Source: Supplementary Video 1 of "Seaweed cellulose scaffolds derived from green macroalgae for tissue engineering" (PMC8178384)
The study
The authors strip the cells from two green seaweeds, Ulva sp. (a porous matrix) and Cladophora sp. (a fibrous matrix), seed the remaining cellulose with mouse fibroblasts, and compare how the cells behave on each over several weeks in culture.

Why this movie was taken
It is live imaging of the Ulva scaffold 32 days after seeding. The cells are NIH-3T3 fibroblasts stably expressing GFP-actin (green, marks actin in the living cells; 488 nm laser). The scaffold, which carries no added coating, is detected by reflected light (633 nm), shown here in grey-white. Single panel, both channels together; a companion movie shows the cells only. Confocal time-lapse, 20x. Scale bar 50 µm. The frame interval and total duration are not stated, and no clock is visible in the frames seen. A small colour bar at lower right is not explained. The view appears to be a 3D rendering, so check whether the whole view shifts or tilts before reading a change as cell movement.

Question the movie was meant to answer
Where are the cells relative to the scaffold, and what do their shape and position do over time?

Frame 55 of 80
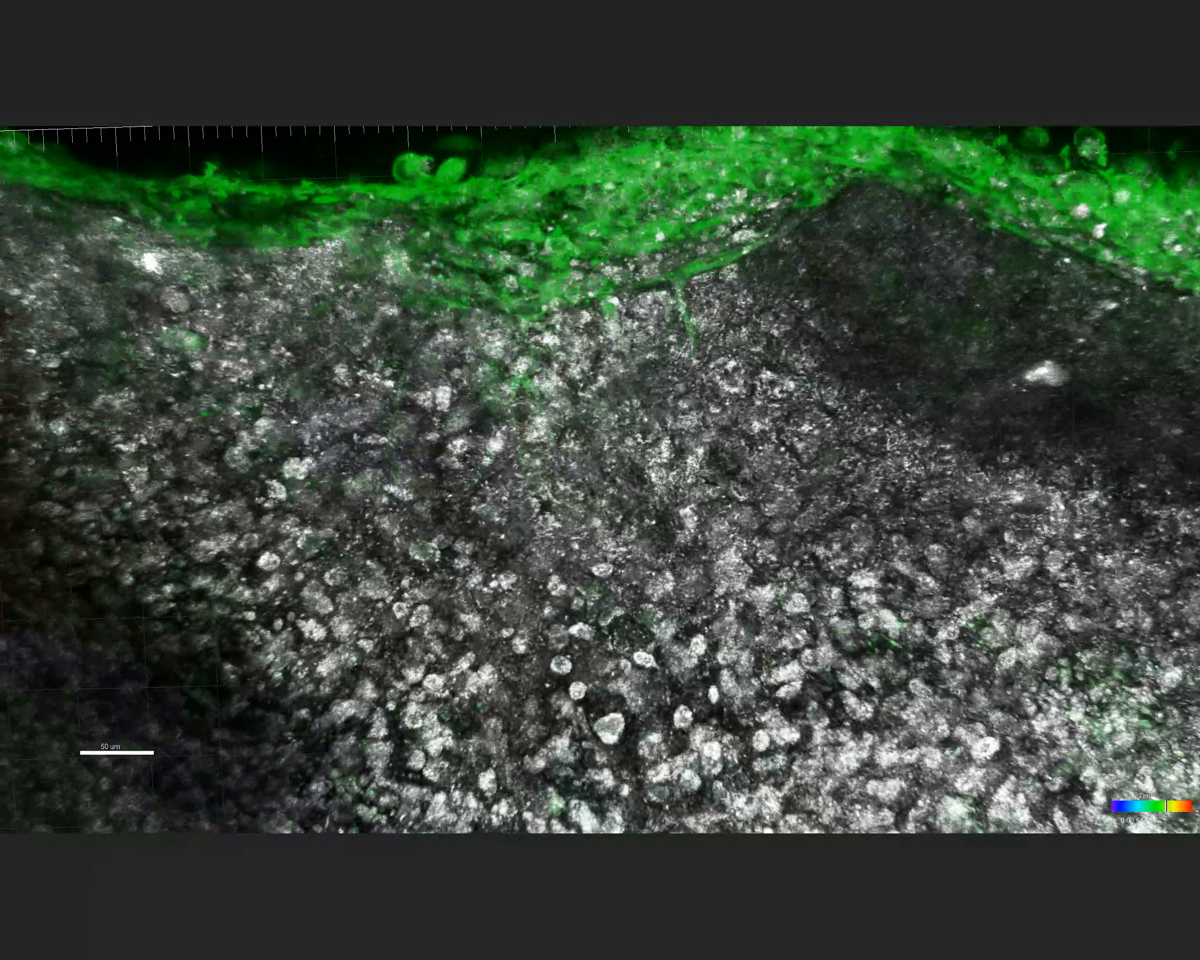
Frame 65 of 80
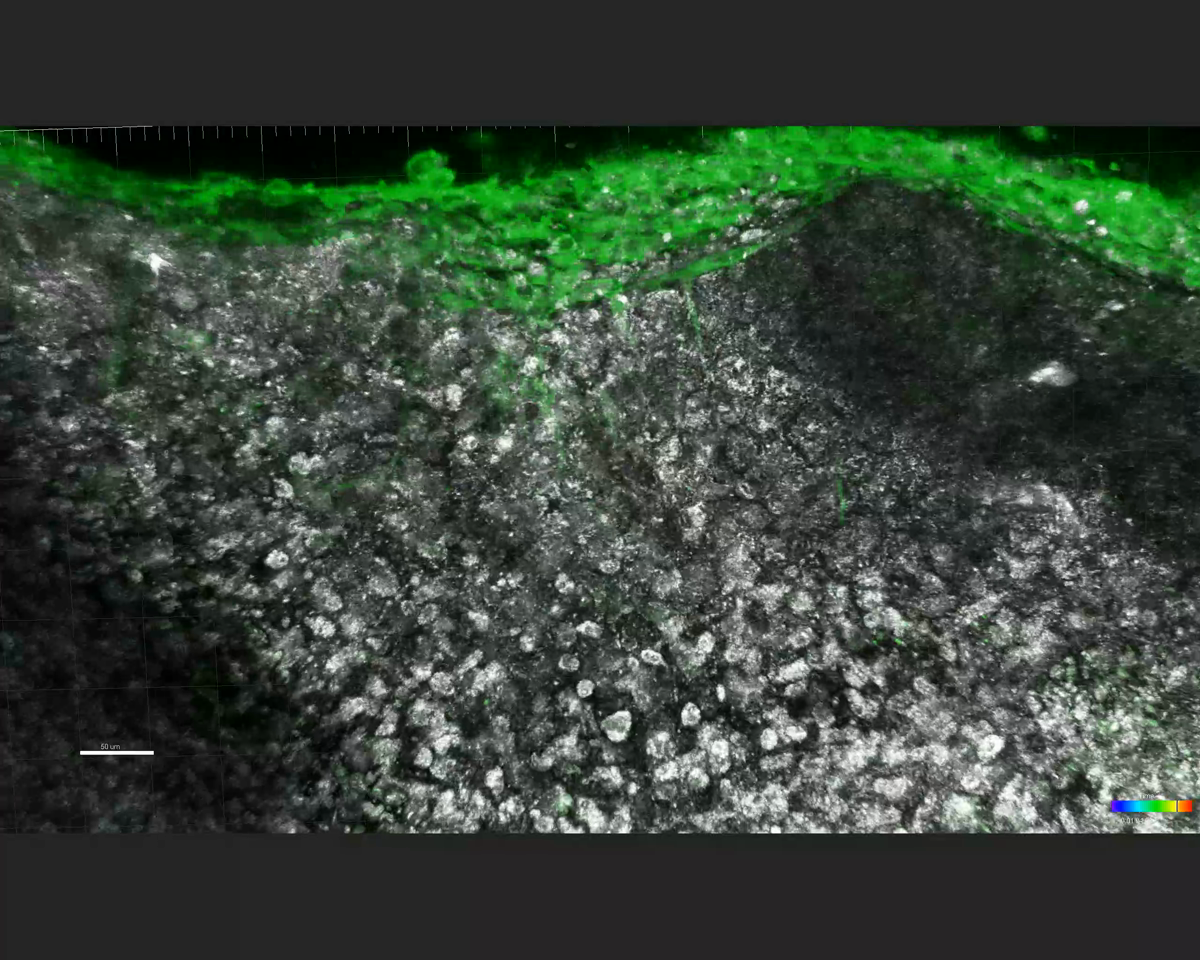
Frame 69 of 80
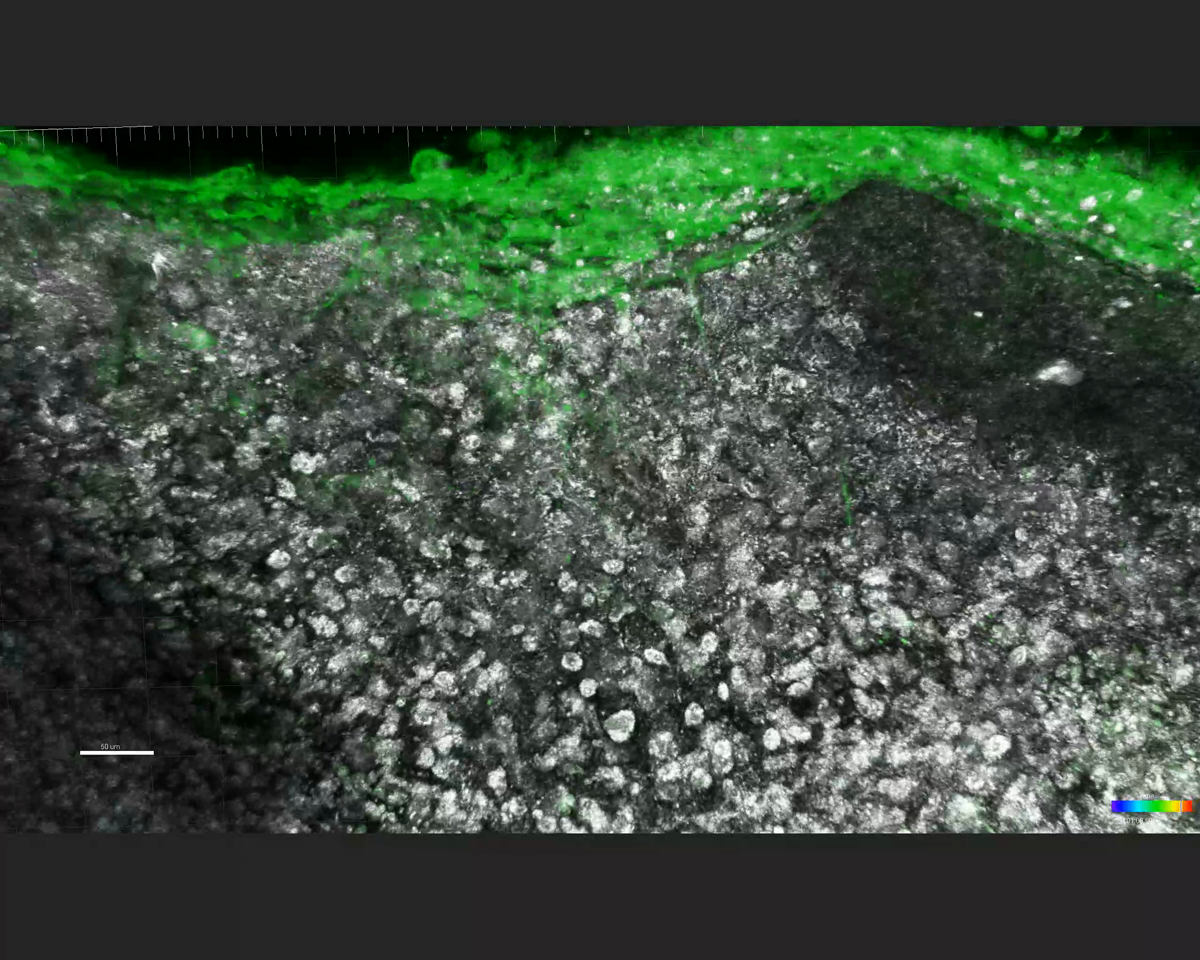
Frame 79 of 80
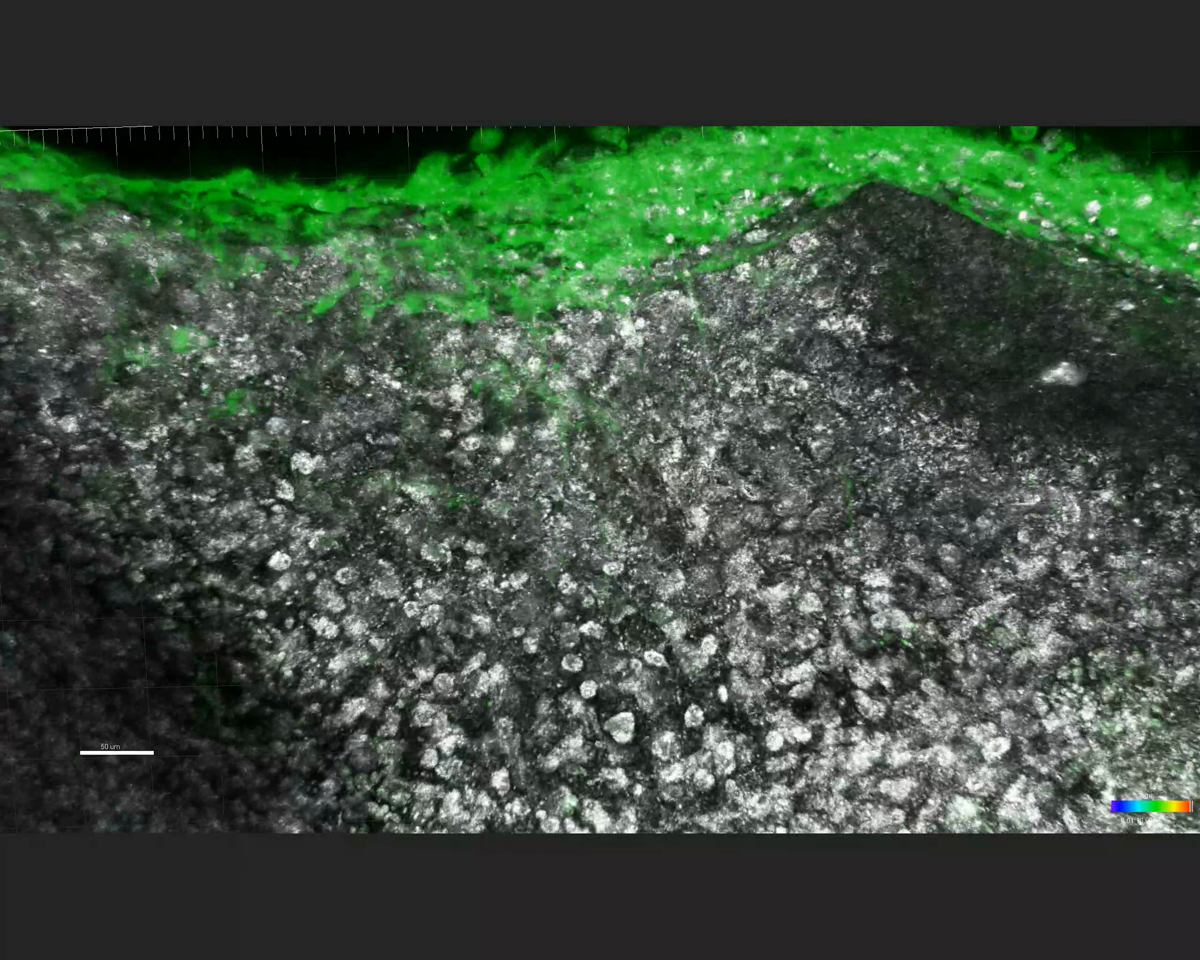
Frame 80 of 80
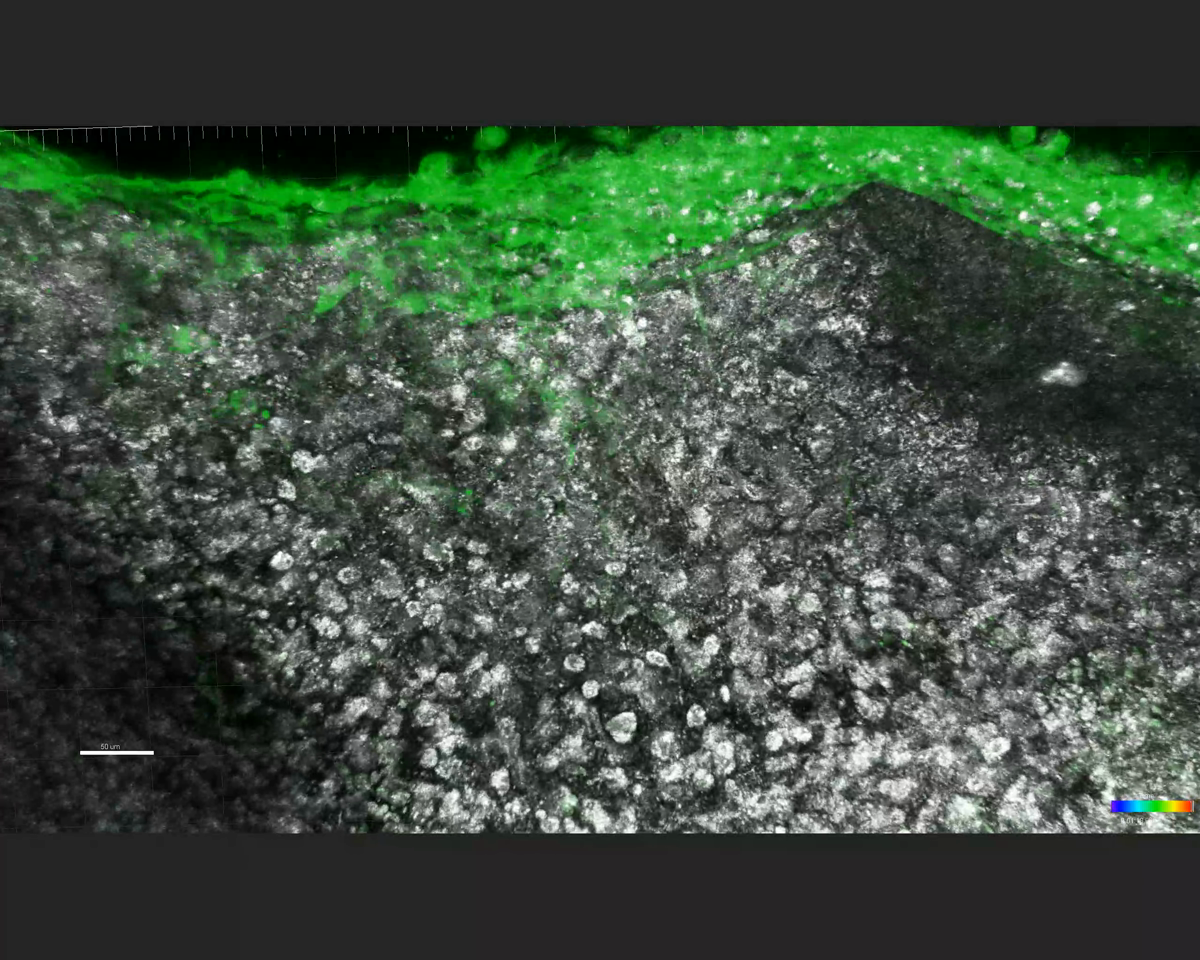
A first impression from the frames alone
One interior fibroblast crawls across uncoated algal cellulose, and its rear appears to advance in a jump. Seen: a faint spindle of GFP-actin lengthens and then shifts by roughly 50 µm almost parallel to the margin, while neighbouring wall bodies move only 1-2 µm. The notes record a rear advance of about 15 µm in the last single step, more than the average step before it. The leading process meets a strand hanging from the branched cells under the band. Established: fibroblasts migrate by front protrusion and rear retraction, and the rear can release abruptly. Inference: this cell has enough grip for real traction on the wall, and may be following a pre-existing process or cell-made matrix track rather than the cellulose. It is the clearest single-cell migration in a movie dominated by sheet motion.

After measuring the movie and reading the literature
One fibroblast crawls along the algal scaffold
One mouse fibroblast on the seaweed scaffold stretched out a long front process, touched a neighbouring cell's strand and moved its body about 50 µm, leaving a thin tail that broke, but a sudden jump of its rear in the last frame could not be confirmed.

This rests on one cell in one recording. Three tests that the first reader's interpretation needs cannot be run: there is no z-stack, no true frame interval (the on-screen clock only counts one second per frame), and no adhesion or matrix label. A fourth, the final rear jump, was run and failed.

The cell itself is real. In the composite it is a faint green smear; the cells-only copy shows a pale nucleus, a long front process and a thin tail. With every frame registered to the scaffold, which drifts about 5 µm over frames 64-80, the median of its signal travels about 55 µm. The same measure in the main movie gives about 50 µm. Its front was already advancing near frames 46-50.

The front extends at about 8 µm per frame until it reaches a strand hanging from branched cells in frames 74-75, and then stays. The body's rear edge is almost still in frames 70-75 and most body advance follows, with the median speeding up about twofold. The nucleus, judged by eye, was already moving before contact. So the order is suggestive, but a single event cannot show that the contact anchored or pulled the cell.

In the final step the rear edge moves anywhere from 7 µm back to 13 µm forward depending on the brightness cut, and is never the largest step. What happens at the end is that a thread, continuous in frame 78, becomes dotted and then breaks, with a bright bead on the remnant. That probably looked like a jump. Part of the remnant may belong to a neighbour.

Two cells in turn, or sliding through depth, is unlikely because intermediate positions are all present and the scaffold changes only gradually. A rise in brightness near frames 68-70 and a gap in the tail count the other way.

No comparable whole-cell crawl was seen in sampled frames of the one independent recording, on Cladophora.

The paper already claims migration and contacts with neighbours, and Figure 5C pictures this cell. Figures 4 and 8 add SEM and a scheme but no tracks. Discontinuous fibroblast migration with abrupt tail retraction is known. Human fibroblasts failed to attach to Ulva lactuca within a week elsewhere, so what this cell grips is a fair question that the movie cannot answer. It is one clear example of familiar behaviour.

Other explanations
1) Two cells in turn, or one cell sliding through depth: about 7%. For: brightness rise at frames 68-70, tail gap in frames 72-76. Against: nucleus and outline followed through intermediate positions, thread rejoining in frame 78, scaffold correlation changing gradually (0.88 to 0.94). Some depth movement alongside cannot be excluded.
2) Whole-view shift: under 2%; 7 px drift against 75-81 px travel.
3) True abrupt rear release in the final frame: about 12%. For: the thread breaks in frames 78-80; +19 px at the 0.7 cut. Against: no cut makes it the largest step. A quick rear advance in frames 76-77 is better supported at 0.6-0.7 cuts (+30 px) but only +1 to +17 px at lower usable cuts, because a thin tail stays behind.
4) The curved tail belongs partly to a neighbour near (250,400): about 25%; a process from there runs into this cell's start in frames 46-54.
5) Guidance by an existing process or matrix track: cannot tell. Nothing green was obvious ahead of most of the front's path; unlabelled matrix would be invisible.

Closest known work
Nearest: PMC8178384 (opened), the source, pictures this cell and reports migration and connection to neighbours; what is left is only a track of one cell and the order front contact, body advance, tail break.
PMC10881163 (opened): fibroblasts migrate discontinuously, with irregular, abrupt retractions of a narrow trailing edge. Same behaviour, different substrate.
PMC6863396 (opened): rapid rear retraction in 3D cell-derived matrix; most fibroblasts slow and elongated. Same phase, different matrix.
PMC11677820 (opened): human dermal fibroblasts failed to attach to decellularised Ulva lactuca over 7 days; cells, preparation and culture time differ.
PMC9786993 and PMC11473597 (not opened; abstracts): retraction fibres and migrasomes; only a visual resemblance to the remnant.

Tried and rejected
The spindle near (840,490) stays put and was rejected as the cell meant. Segment ends along the path were unstable because beads and crossing processes merge; flux medians and five rear cuts replaced them. The automatic nucleus detector failed except at frame 80, so nucleus positions are by eye. A first scale-bar search misfired, then was redone. My earlier statement that contact did not obviously change the movement was too strong: the median speeds up about twofold after frame 75. Searches on anchor-and-release, stick-slip and live imaging on algal cellulose gave no closer match.

